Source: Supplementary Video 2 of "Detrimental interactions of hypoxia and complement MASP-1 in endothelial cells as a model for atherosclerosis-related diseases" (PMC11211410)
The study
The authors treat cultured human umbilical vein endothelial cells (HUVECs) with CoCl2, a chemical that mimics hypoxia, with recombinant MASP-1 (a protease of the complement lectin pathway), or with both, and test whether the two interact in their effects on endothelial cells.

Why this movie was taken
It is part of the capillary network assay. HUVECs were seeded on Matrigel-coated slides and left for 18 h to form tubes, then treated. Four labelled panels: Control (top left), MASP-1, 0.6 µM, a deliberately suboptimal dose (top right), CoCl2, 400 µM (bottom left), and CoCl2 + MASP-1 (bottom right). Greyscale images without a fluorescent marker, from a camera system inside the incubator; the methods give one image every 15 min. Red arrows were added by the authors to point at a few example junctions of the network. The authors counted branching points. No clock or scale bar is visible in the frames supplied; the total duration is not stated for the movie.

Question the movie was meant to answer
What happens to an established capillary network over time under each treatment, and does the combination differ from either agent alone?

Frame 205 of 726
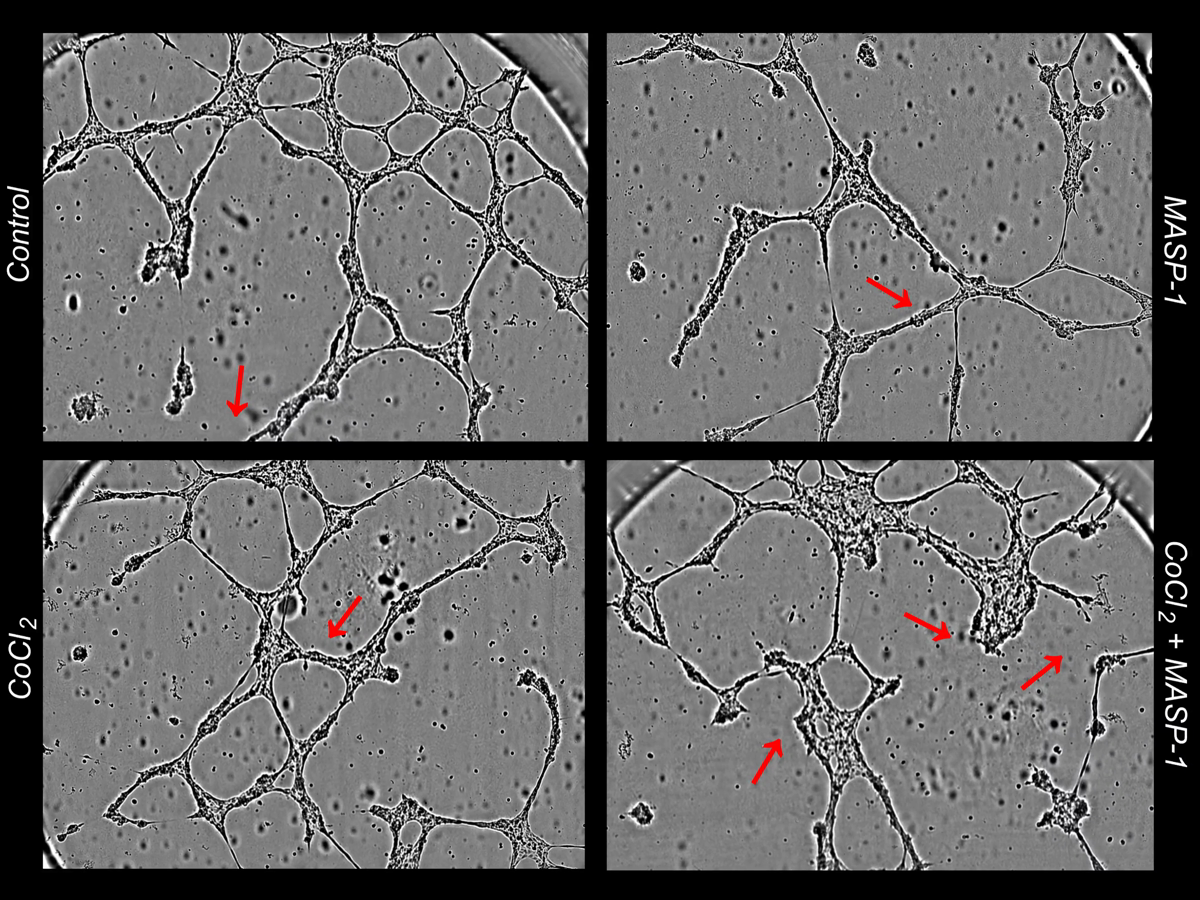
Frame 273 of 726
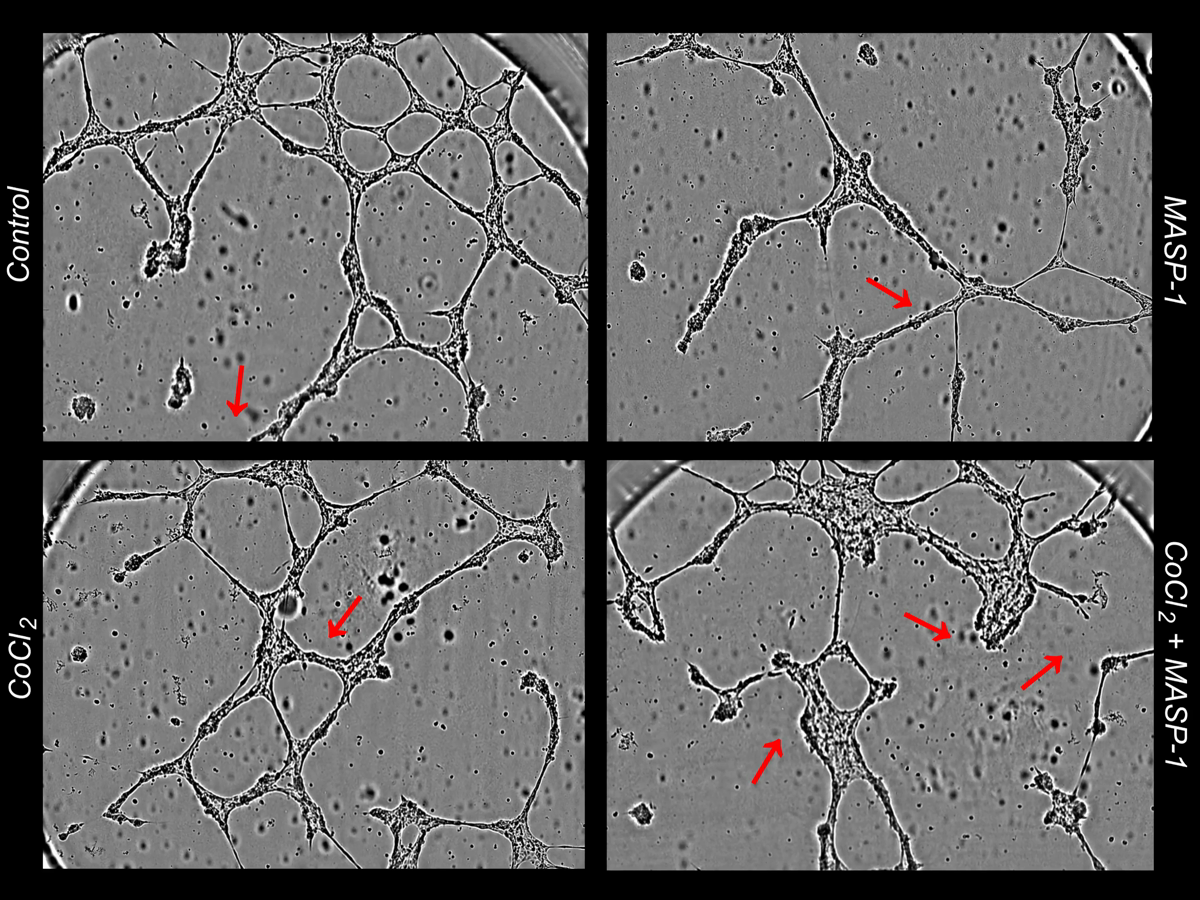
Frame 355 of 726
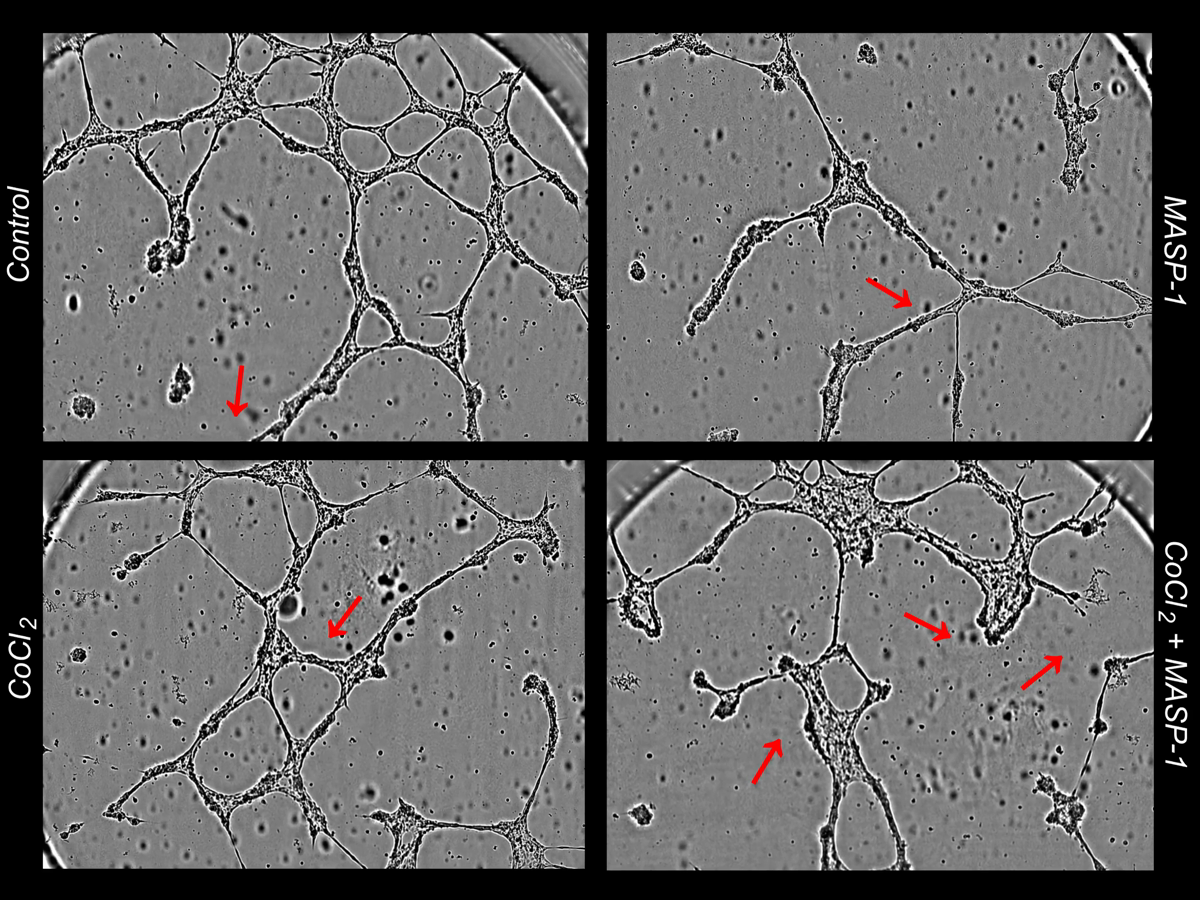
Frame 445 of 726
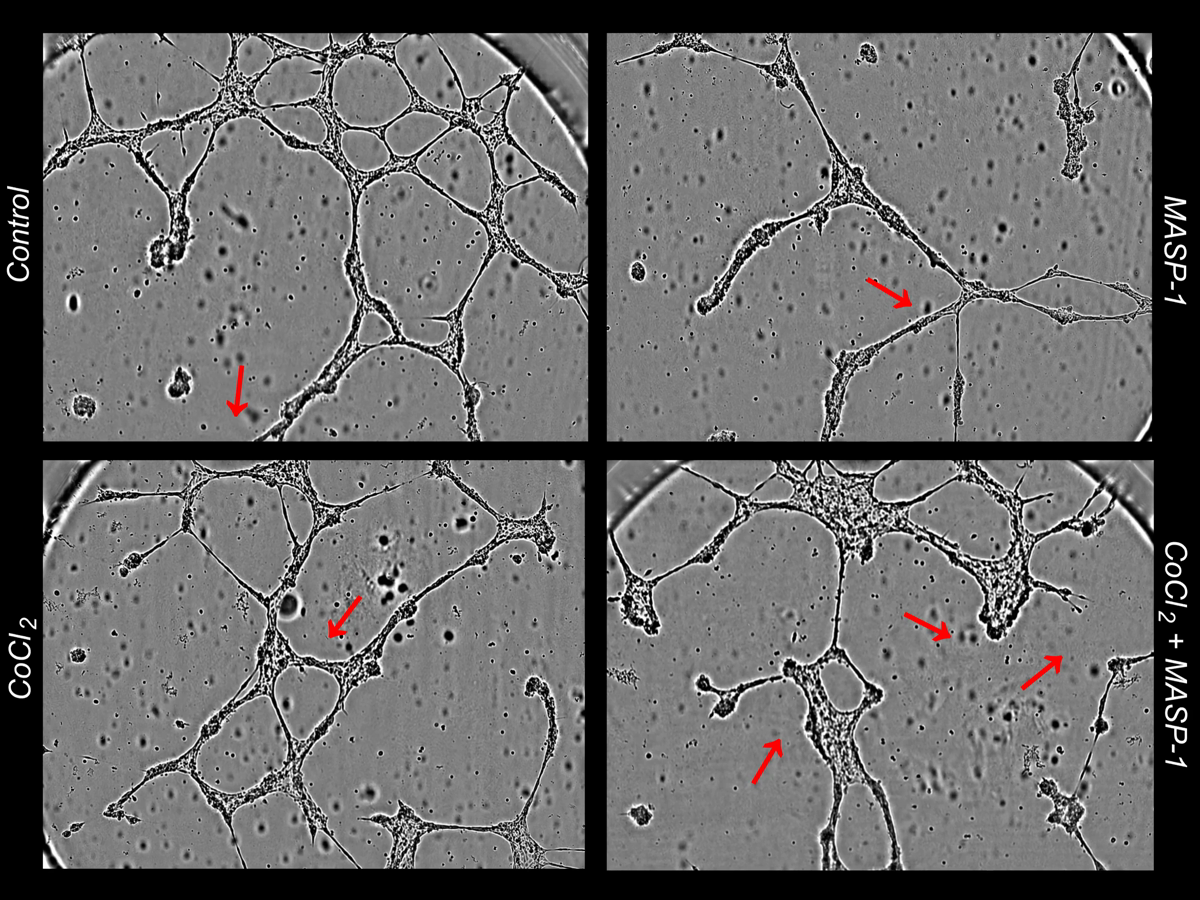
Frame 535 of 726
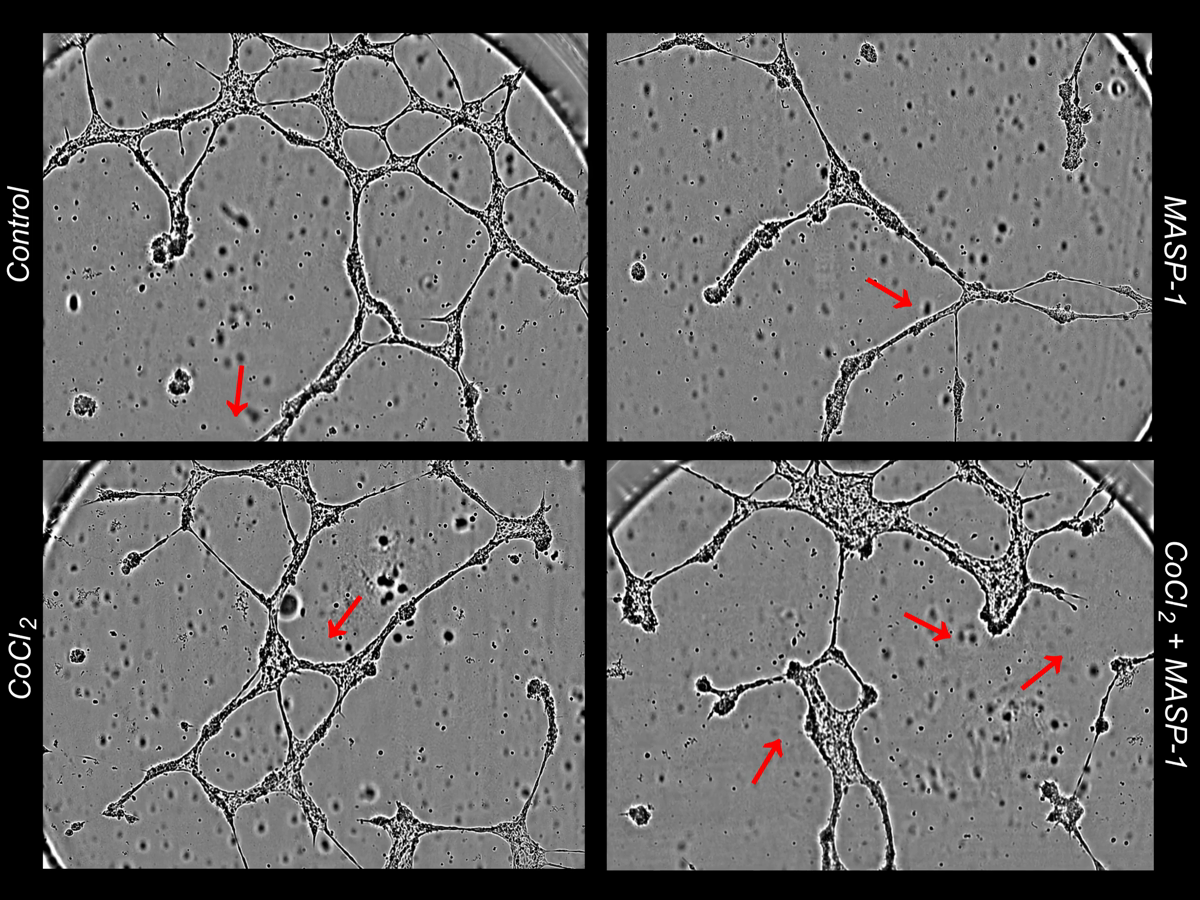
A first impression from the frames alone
Cords turn into beads on threads (pearling) before and instead of breaking. Seen: fairly even multicellular cords become rounded cell clumps joined by narrow necks. The thread under the arrow ends as one compact bead on a fine line, and the strands to the right become beaded. The left cord gains an end knob, a mid-length bead and a thin neck at the node. Inference: cells may lose grip on the gel or gain cortical tension, so the cord behaves like a contractile thread that pearls. That would make breakage the end state of a shape instability rather than only of adhesion failure under load. The notes describe individual necks but not this general pattern.

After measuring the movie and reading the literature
Cell cords thin between clumps already there
In one MASP-1 well some strands of blood-vessel cells end up looking like beads on threads, but 10 of the 13 bulges examined go back to earlier clumps, corners, junctions or broken stumps, and none of the seven breaks followed showed a row of beads first.

Limits first: bead spacing cannot be tested with 1-3 bulges per cord, no control cord is as thin as the thread, there is one field per treatment, and the only other movie has no cords.

The first reader proposed that MASP-1-treated cords pearl, turning from even cylinders into beads on threads, before or instead of breaking.

The look is real in part. From frame 143, width variation rises in 3 of 5 measured MASP-1 cords, most clearly in the thread below the arrowed junction (CV 0.23 to 0.59, neck thinning to 6.0 px), and less in the right strand and diagonal; it does not rise in the left and lower-left cords. From frame 1 it rises in 2 of 5, because three cords were already uneven.

The bulges are mostly old. Of 13 late bulges, 10 go back to an earlier clump, corner, junction or stump. The three lower-left bulges can be followed from frame 143 to 705; the thread's clump was already there, longer, at frame 1. Three do not trace back: the left end knob, which is new, a small late swelling on the diagonal, and a bump on the thread's neck. Maximum width shows no clear net gain in 5 of 5 cords between frames 143 and 725, although the thread and right-strand bulges thicken for part of that time, which counts against me.

Nor was beading a prelude to breaking. None of 7 breaks followed showed a row of beads; five have a usable pre-history. At least two other losses were not followed. The beaded strands were intact at the end.

Rising variation is also seen outside MASP-1 alone: a control cord (0.17 to 0.31), a CoCl2 cord (0.28 to 0.41) and a combined-treatment cord (0.11 to 0.22). Other control cords did not change clearly. The thread's gain is the largest of all, and without a width-matched control I cannot exclude a stronger effect under MASP-1.

The best reading, about 75%, is ordinary coarsening: cells gather at existing clumps, links thin and part, free ends round up. The contractile cause is inferred. Published work on Matrigel networks describes narrow clusters that break and retract under myosin II contractility, and MASP-1 activates Rho-kinase and myosin light chain in HUVEC monolayers. Cell loss may contribute. The source paper reports and plots junction loss, in all groups including control, with no mention of beading found. Low interest.

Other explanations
Pearling, a shape instability with its own spacing, about 8%. For: final look of the thread, CV 0.23 to 0.59, temporary thickening of two bulges. Against: only 3 of 13 bulges untraced, 0 of 7 breaks beaded first, peak number steady in lower-left (3.0 in all thirds) and diagonal (2.0, 1.6, 1.9), left 4 to 2. Spacing test cannot be run.
Cell loss or death as the main cause of thinning, about 10%. For: thread area 1449 to 882 px; MASP-1 panel area 0.249 to 0.111. Against: control area also falls, 0.335 to 0.238; loss out of view and fading contrast also lower area; no death marker.
A stronger or MASP-1-specific change of shape, about 7%. For: the thread's CV gain from frame 143 (+0.36) is the largest measured; the largest control gain is +0.09 (right cord 0.22 to 0.31) and CoCl2 curve +0.15 (0.26 to 0.41). Against: thread is one object with no width-matched control; panel-wide branch CV has no clear MASP-1 trend (0.237 to 0.268, peak 0.289 mid-film) while CoCl2 goes 0.207 to 0.294 and control 0.225 to 0.209 (noisy).

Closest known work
PMC6834294 (opened by passages): on Matrigel, endothelial and other cells condense into progressively denser clusters, and 'long and narrow clusters eventually break and retract, letting the adjacent holes merge'; explained by myosin II contractility and material failure. Same: clumps, narrowing links, breaking and retraction without MASP-1. Different: early patterning, not an 18 h network followed after treatment; no cord-width profile in the passages read. PMC6509239 (opened by passages): MASP-1 causes Rho-kinase-dependent myosin light chain phosphorylation, actin rearrangement and junction disruption in HUVECs; monolayers, not cords. PMC7675981 (not opened, search opening only): myosin II contractility forms mesothelioma aggregates. Pearling searches returned no cell-cord case among the hits; this is not proof that none exists. Left as new: only width measurements of a few cords in one field.

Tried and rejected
Panel-wide branch CV: noisy, branches change between frames, so weak evidence. Geodesic width profiles: failed on the late thread (path ran round the lower-left cord) and partly on the control lower-left cord at frame 1; thread redone row by row. First thread CV included the top node; redone below it at three thresholds. Column profile of the right strand: CV 0.39 to 0.56, maximum dips then recovers; early frames include a side branch. Dense tracking starts at frame 143, so diagonal and lower-left bulges are traced to then, not continuously to frame 1. Earlier draft's claim of no MASP-1 specificity was too wide and is narrowed.

